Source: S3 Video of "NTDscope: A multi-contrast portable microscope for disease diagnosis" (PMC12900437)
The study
The authors present a portable microscope built from mobile phone camera parts, with a reversed-lens system of about 1x magnification and a wide field of view. They try it in brightfield, darkfield and fluorescence on samples such as blood, urine, stool, parasite eggs and molecular assays.

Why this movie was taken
It is a trial of the device on live, unstained Schistosoma mansoni material. Eggs were extracted from livers of infected hamsters, and the sample contains miracidia (the larvae) hatched from such eggs. No fluorescent marker is used. The movie is a single panel. The first frame has a light background (brightfield, lit from the inner LED ring) and the last a dark background with bright objects (darkfield, lit from the outer LED ring); the moment of the change is not stated. The sample holder used and the identity of individual objects are not stated. Scale bar 1 mm (printed). No clock is printed and the frame interval is not given.

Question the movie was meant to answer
What can be seen of the objects in this sample, including any movement, under each of the two kinds of illumination?

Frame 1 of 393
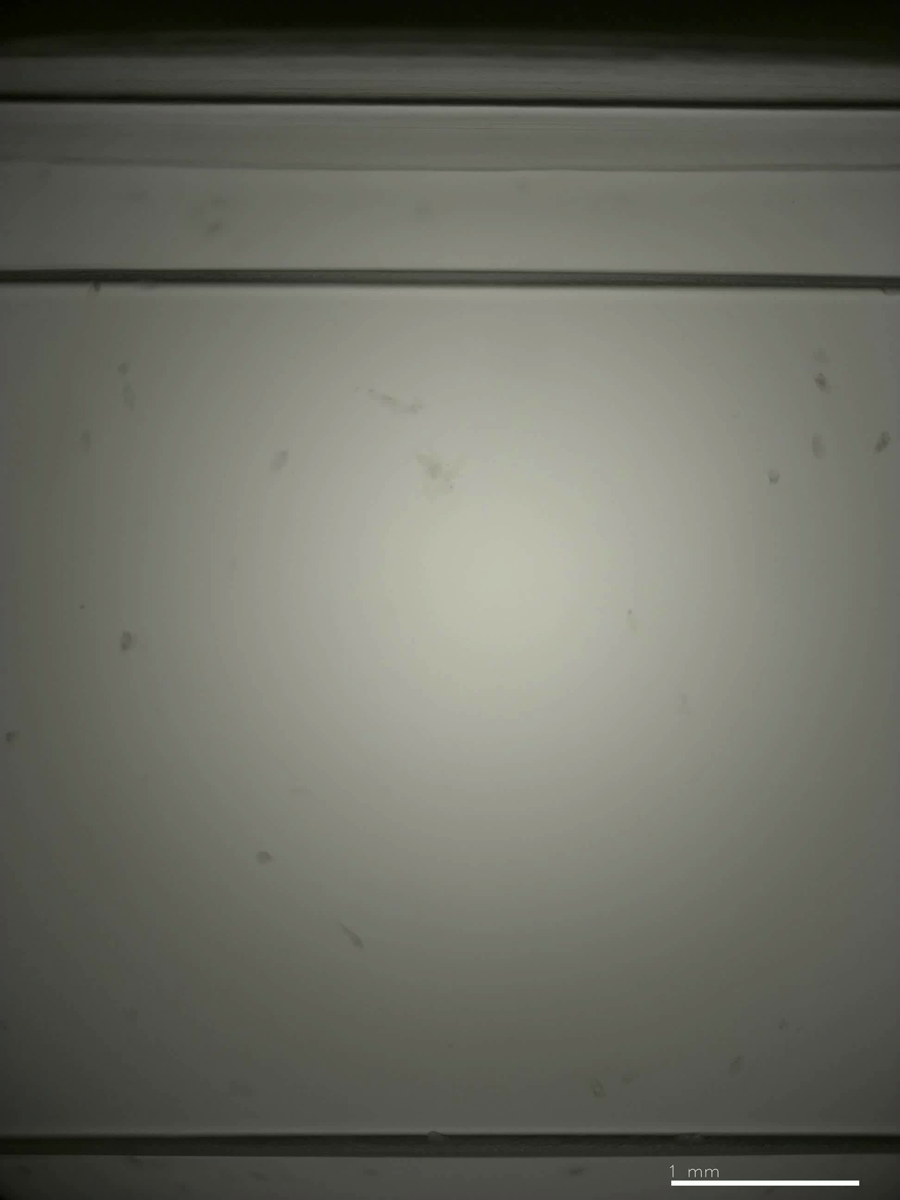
Schistosoma mansoni is filmed here at the step between its mammalian and snail hosts. Its eggs, which lodge in the liver, each enclose a miracidium within a tanned protein shell with a lateral spine. Fresh water, warmth and light are known to rouse the larva, water enters the egg, and the shell ruptures. The freed miracidium is driven by cilia on its epidermal plates, typically at about 2 mm per second; it cannot feed and lives for hours on stored glycogen, in which time it must reach a snail. An egg is passive, so sustained, self-directed travel is what would separate larvae from eggs and hamster liver debris.

The sample is sparse: a few dozen small bodies lie scattered in the fluid, many oval and roughly 0.1 mm long, which fits both eggs (about 140 by 60 µm) and miracidia. No spine or cilia can be resolved, so neither can be named from shape. The ragged clump and the wispy strand in the close-up, each some 0.2–0.3 mm across, are probably liver remnants. Unstained tissue absorbs little light, hence the faint brightfield contrast. One frame cannot reveal swimming; the coming frames, then darkfield scattering, will test which bodies move.

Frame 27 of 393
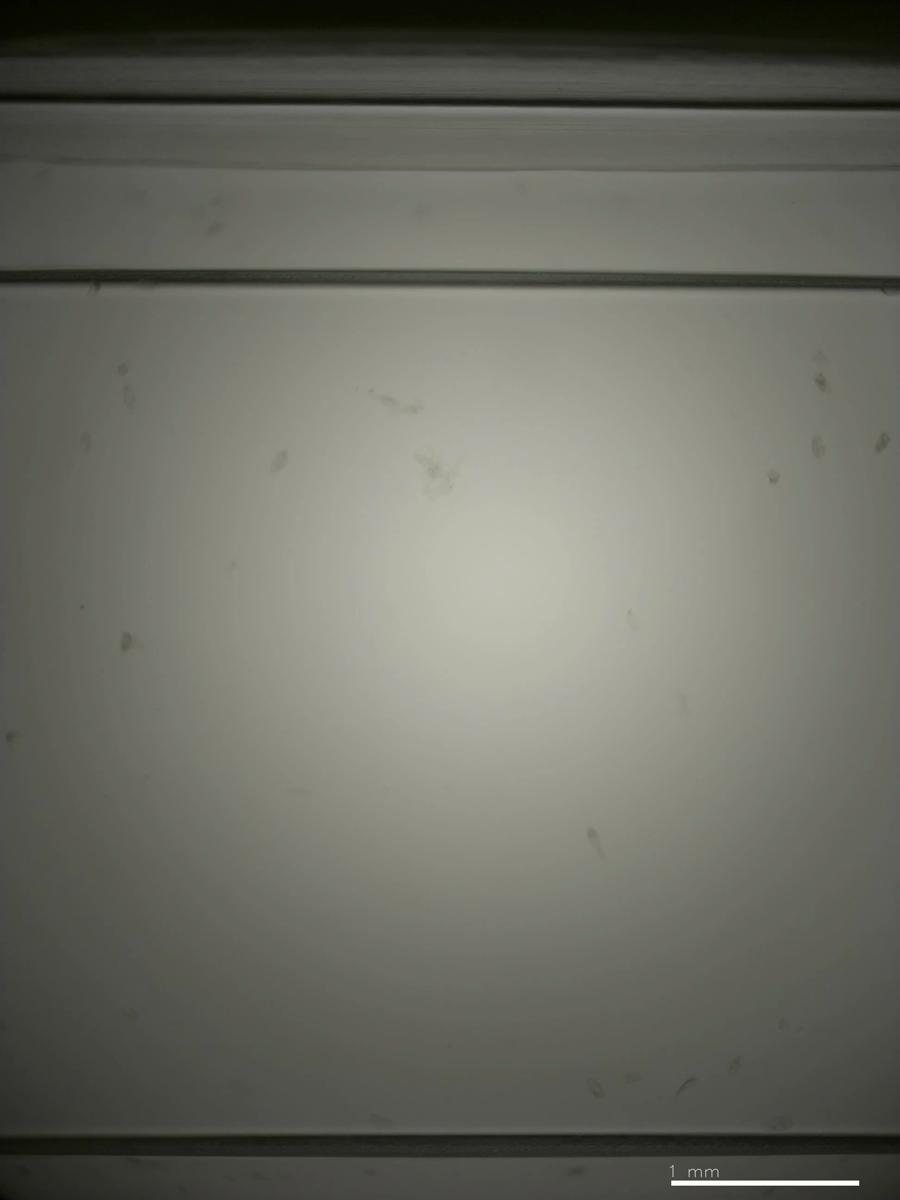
At least four bodies are moving under their own power, which identifies them as probable live miracidia. Of two fast ones, the first swims obliquely to the far edge of the chamber, turns among resting bodies there and heads back; the second first moves the other way, wheels round, then follows much the same diagonal and veers along that edge. Two more creep along the far edge itself in opposite directions, at only about 0.012 and 0.018 mm per frame. Opposite headings at the same moment rule out a shared current.

Each fast larva averages about 0.12 mm per frame, over half its body length. Both make their longest steps, near 0.18 mm against a usual 0.09 mm, in mostly the same frames, so the record probably skips moments and a single long step is not a burst of speed. The broader end leads and the tail tapers, as expected of an anterior that carries the apical papilla and penetration glands. Drive probably comes from coordinated ciliary beating, though cilia are unresolved. The second larva's change from rounded to elongated could be muscular stretching or tilting out of plane.

Most other oval bodies and the two ragged clumps hold position, consistent with eggs, shells or liver debris, though a resting or dead larva would look the same.

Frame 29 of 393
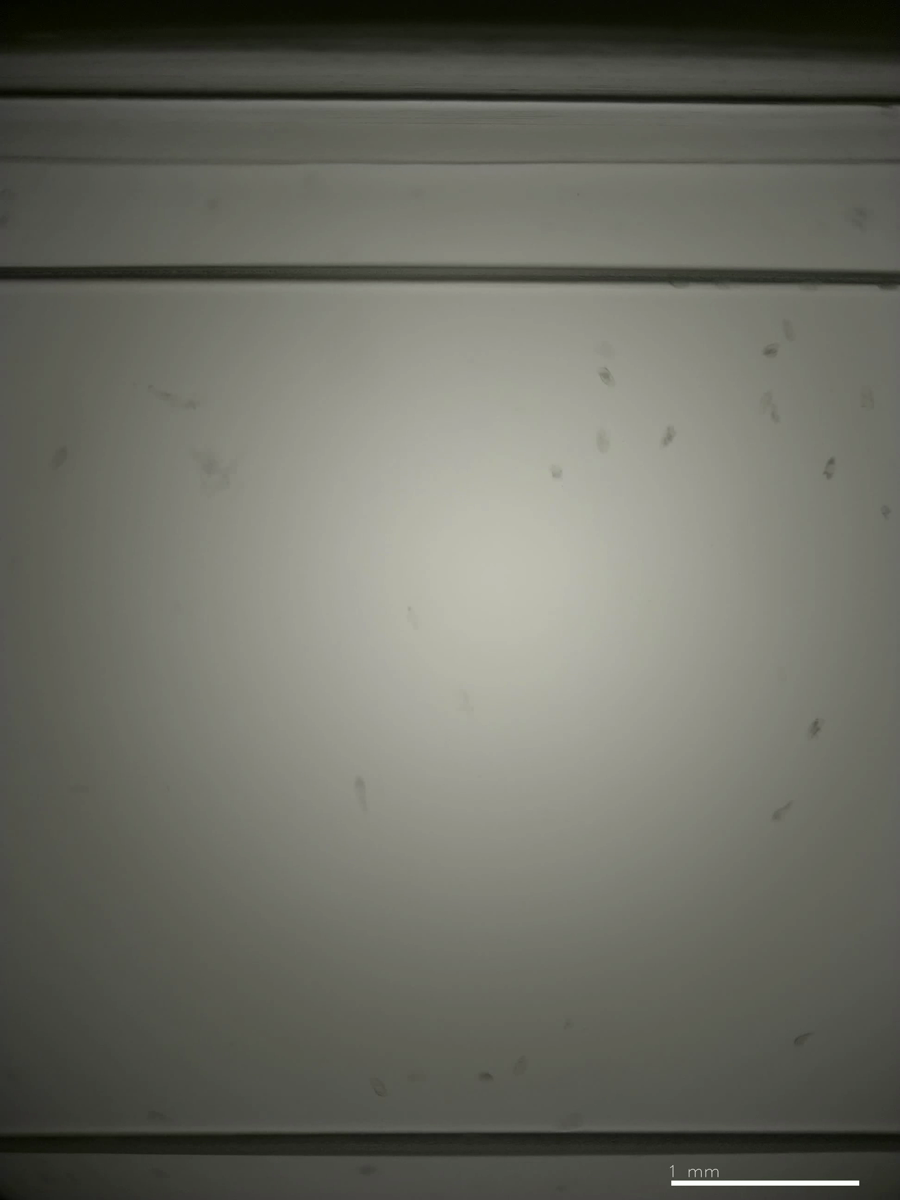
The first miracidium keeps swimming away from the far edge, rounded end leading and tail trailing, even though the whole sample has just been repositioned. The resting bodies, both liver clumps and even faint, out-of-focus bodies all shift together by about 1.15 mm with their spacing intact, so the holder or optics moved rather than the animals. Measured against those neighbours, the larva advances about 0.26 mm over two frames, close to its earlier pace. The jolt therefore did not visibly halt or turn it, and its ciliary drive probably continued throughout.

The second larva, near the edge, gains only about 0.1 mm on its resting neighbours and now looks compact instead of slender. It may be contracting, or turning so that it is seen more end-on; muscle and cilia cannot be separated here.

The oval bodies newly visible on one side were brought into view by the shift. They are egg- or miracidium-sized, but two frames cannot show which can swim.

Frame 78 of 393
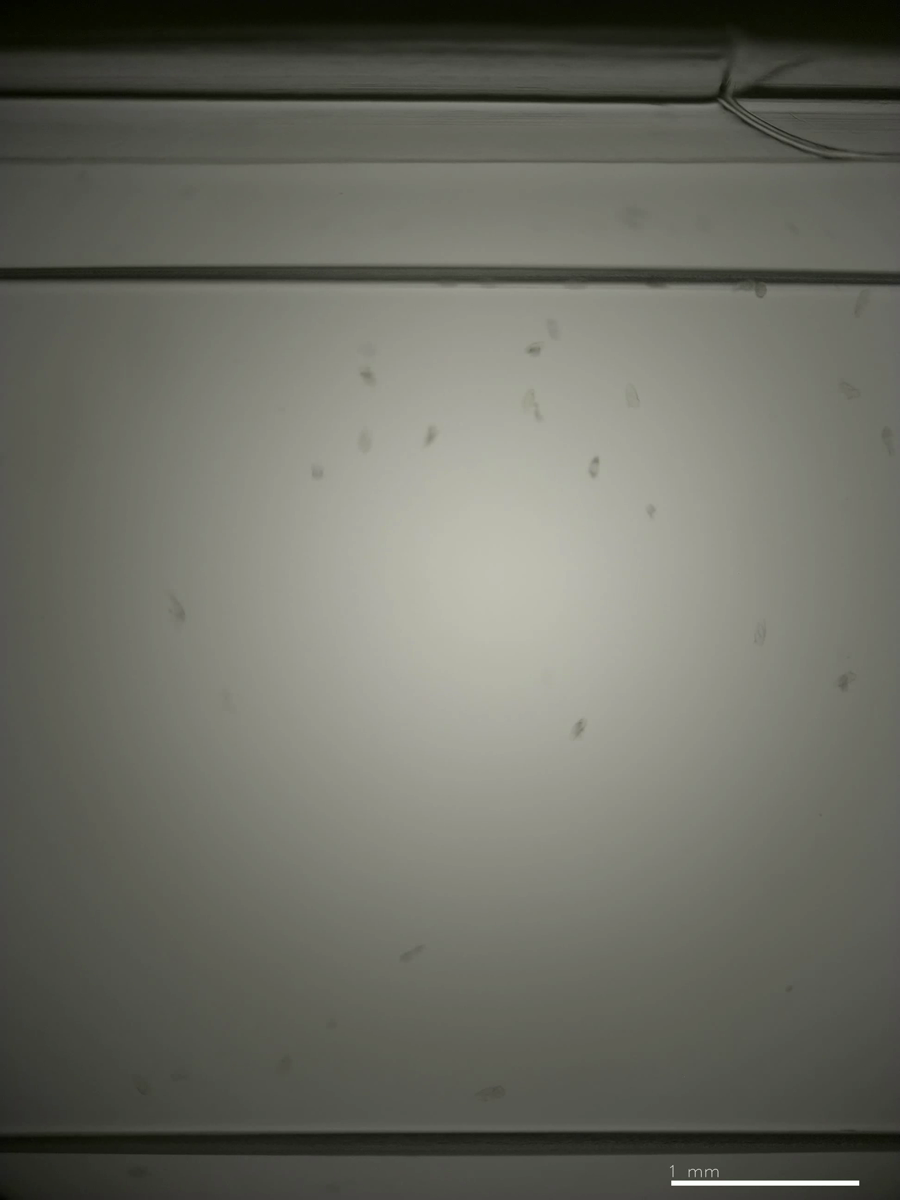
At least four fast miracidia and two slow ones are now swimming independently, while most of the oval bodies around them stay put. The first crosses the chamber in a nearly straight run averaging 0.12 mm per frame, passes the ragged clump without pausing and reaches the wall opposite the far edge. It slides along that wall for a few frames, bends away from it and heads diagonally inward, so contact probably prompted the turn. Long runs broken by turns are known in miracidia with no snail cue nearby.

The second larva, slow and compact earlier, leaves the far edge, speeds up from roughly 0.06 to 0.09–0.10 mm per step and swims out of view, so that compact phase was brief. Two ovals whose motility was undecided have also left their places on curving paths. All these larvae double their steps in the same frames, as skipped moments in the record would produce, not shared bursts.

The two creepers beside the far edge still part company, one at about 0.011 and the other at 0.017 mm per frame, and both drift away from the wall without speeding up. Persistently weak propulsion explains this better than drag at the wall.

The resting ovals keep their spacing through a second repositioning of about 1.25 mm, so eggs, empty shells and inactive larvae remain indistinguishable.

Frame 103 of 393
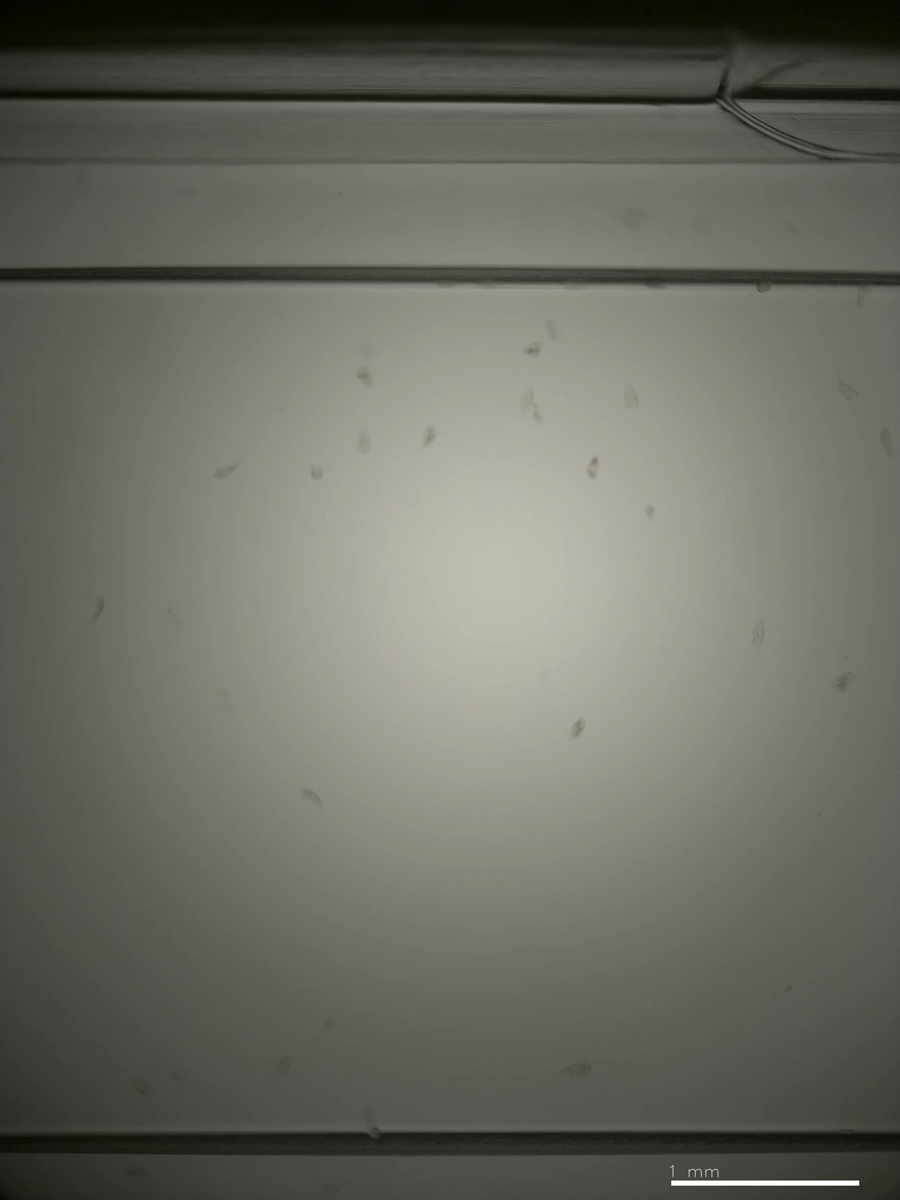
The larvae are still dispersing, and they now show two styles of swimming. The first miracidium crosses back in a gentle arc at about 0.12 mm per frame and meets the far edge again. A third leaves the opposite wall on a nearly straight run at a similar speed, passing resting ovals without pausing. Another enters from outside the view; it could be the second larva returning.

A further miracidium instead winds through open fluid, covering less net distance and reversing well away from any wall. Such turns are probably spontaneous, though contact with the chamber floor or roof cannot be excluded. It twice rounds up near a turn, then lengthens, and finally appears bent. Bending suggests that body-wall muscles help steer while cilia push, although tilting could still explain the rounding.

The slow creeper moves away from the wall yet stays near 0.02 mm per frame, which favours weak propulsion over hindrance by that wall. Its resting neighbours do not follow, so a shared current is unlikely.

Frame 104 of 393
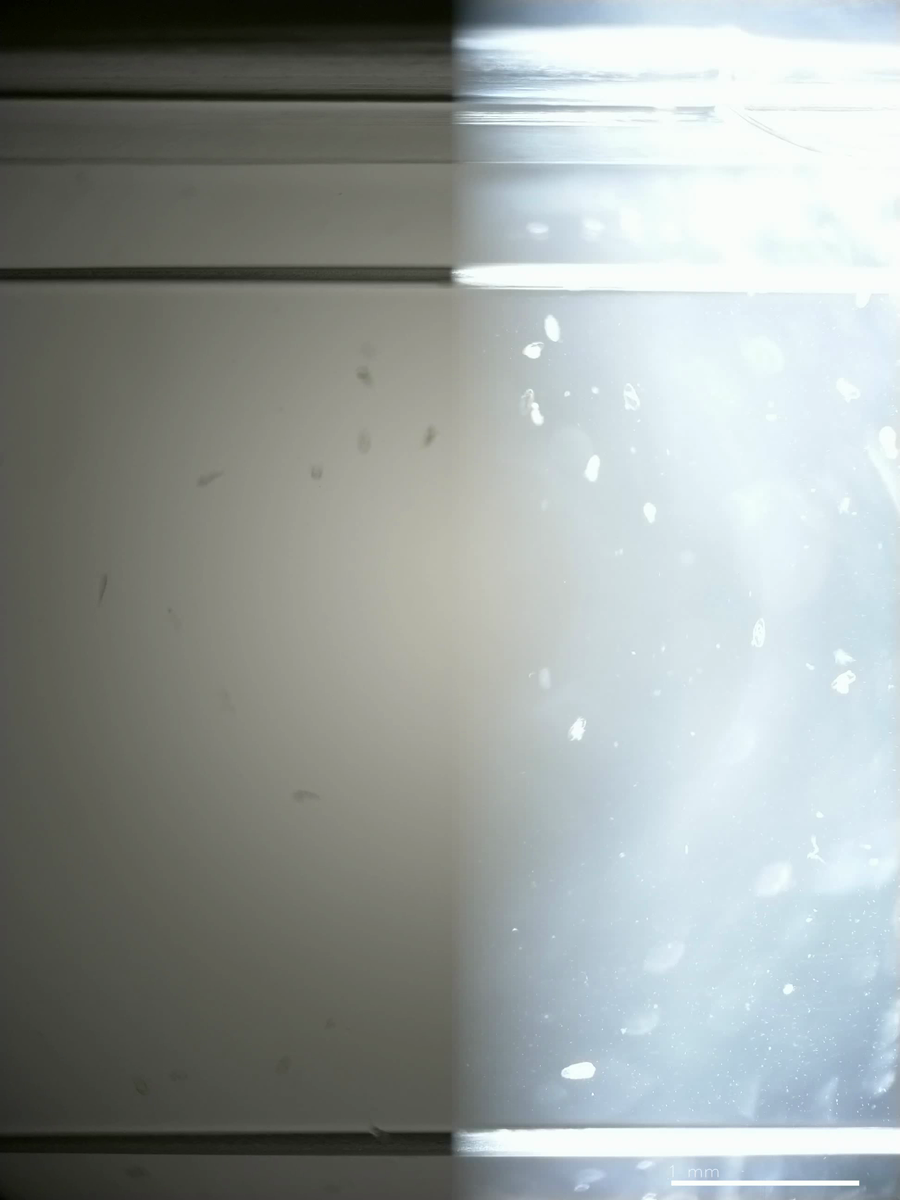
The miracidia on the side still in brightfield keep swimming as the illumination changes. Two advance about 0.10–0.12 mm in this frame, matching earlier speeds, while a third gains only about 0.03 mm as its axis swings and its body curves, probably partway through a turn. The other side is already in darkfield because the camera reads out the change within one exposure, so its sudden brightness is not a biological response. Miracidia are known to be light-sensitive, but one frame is too short to test that here.

Darkfield gives the first hint of differences among resting bodies, which stay in place. Some scatter light throughout, as expected of eggs or larvae packed with tissue; a few show mainly a bright rim around a dimmer centre, suggesting emptied shells, which would soften the earlier "indistinguishable". Focus and near-saturation could mimic this. Many fine specks, barely absorbing before, now appear, probably liver or shell debris.

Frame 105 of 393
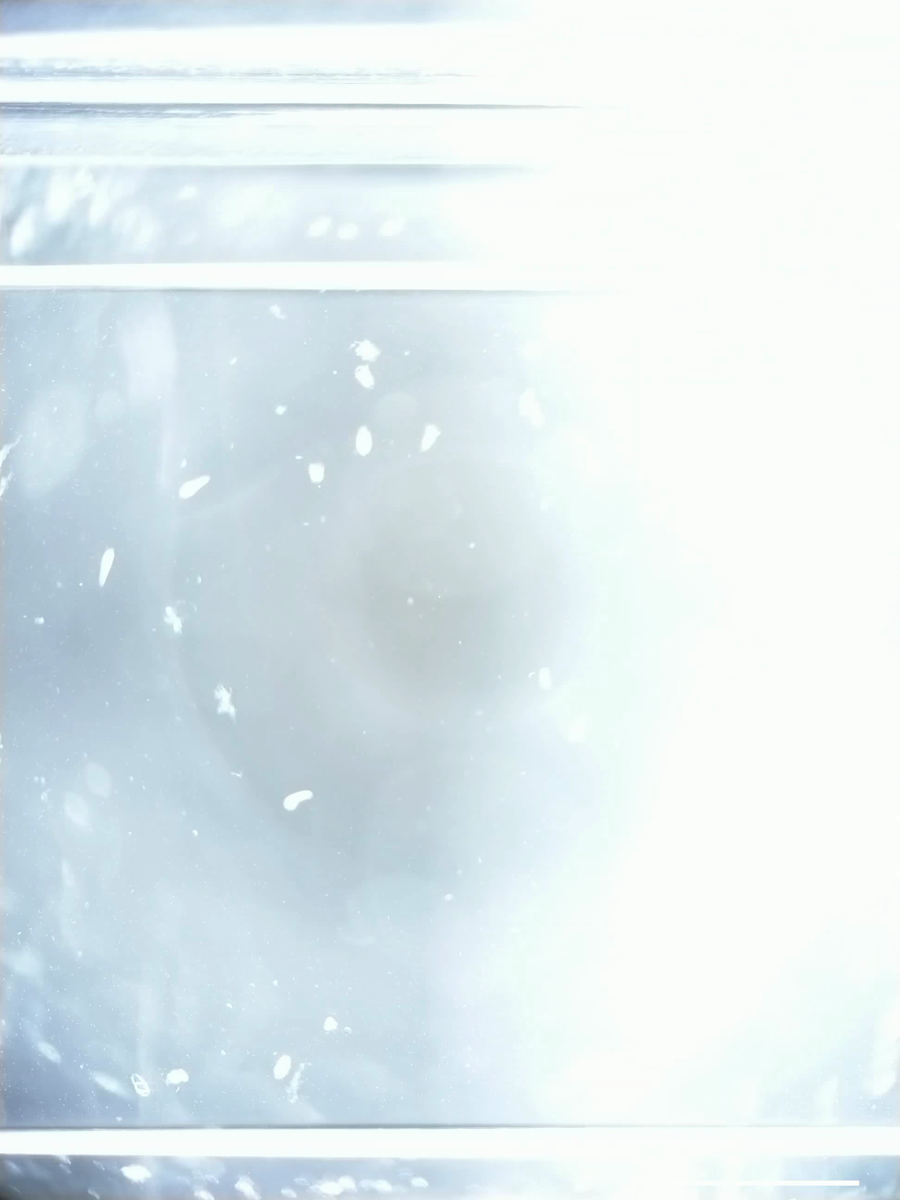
The miracidia swim on through the completed switch to darkfield, with no immediate stop or startle. The two fast larvae advance about 0.10 and 0.12 mm in this frame, as before, while nearby resting ovals hold still. One frame of brighter light still cannot rule out a slower phototactic response.

The turning larva gains only about 0.05 mm and remains visibly bent, its axis swung further. Seeing the curve under both illuminations makes real body bending likelier than a focus effect, consistent with body-wall muscle steering while cilia, still unresolved, push.

These swimmers are now seen in darkfield and scatter light throughout, as expected of tissue-filled bodies. Several resting ovals look equally filled, so they could be embryonated eggs or inactive larvae. One near the far edge is a bright outline around a dim centre, supporting an emptied shell. Two faint ragged bodies now scatter strongly without moving, probably debris or collapsed shells. Overexposure hides bodies on the other side; their disappearance is not biological.

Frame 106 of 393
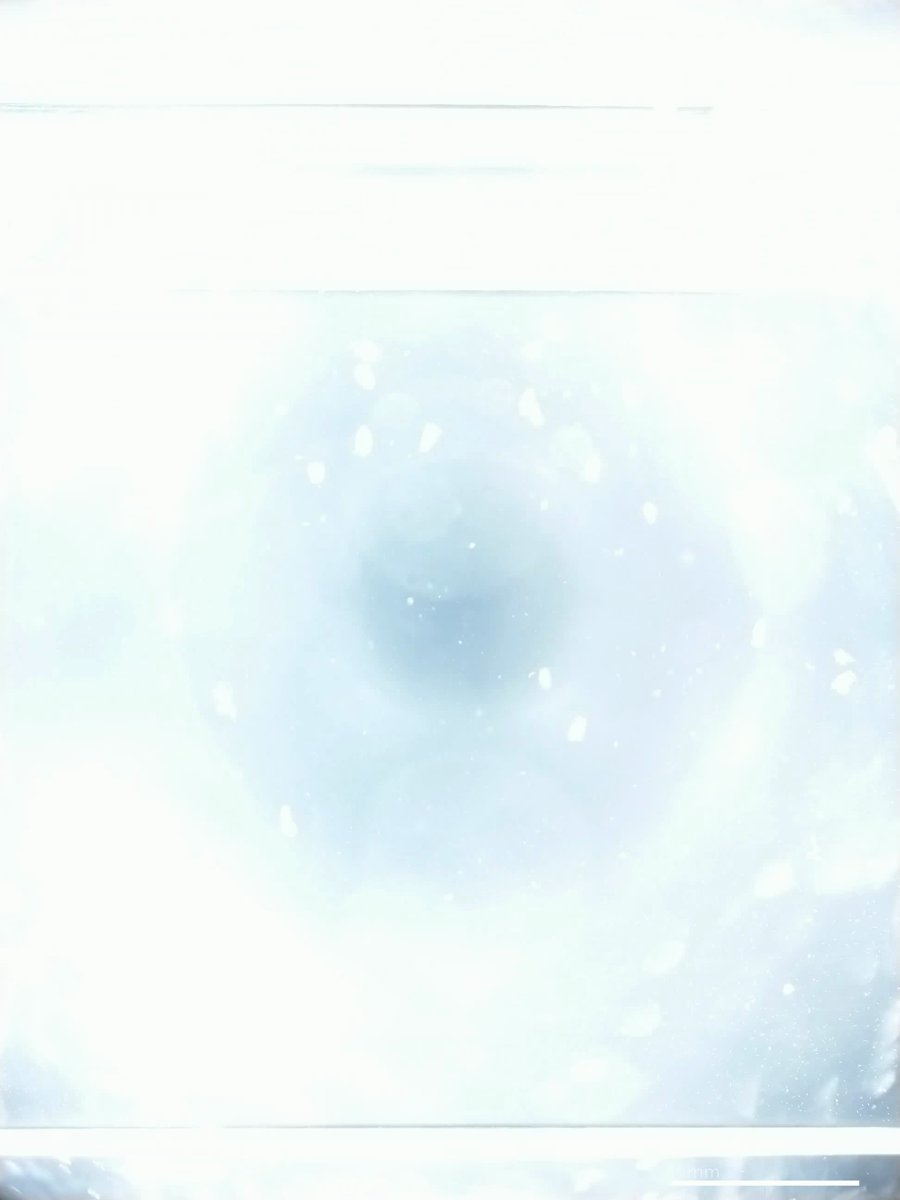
The turning miracidium keeps swinging round while it travels. Its axis has swung by roughly 75–80° in this frame, and the broader end still seems to lead, while the ragged clump beside it and the resting ovals hold position. The body is straighter, though still slightly curved, as expected if body-wall muscles are steering while cilia, still unresolved, push.

Its centre advances about 0.12–0.13 mm, up from 0.03 and 0.05 mm. Earlier larvae often doubled their steps together where the record skips a moment, and the other swimmers that could reveal a skip are hidden here. The larger step and swing may therefore span two moments, so a burst of ciliary thrust on straightening is possible but not shown.

The turn was already under way as the lamps changed, so it is not evidence of a light response.

Overexposure now hides the two fast larvae and the presumed empty shell, so their disappearance is not biological. Bodies reappearing on the opposite side were likewise masked. Near-saturation makes filled and empty bodies hard to separate here.

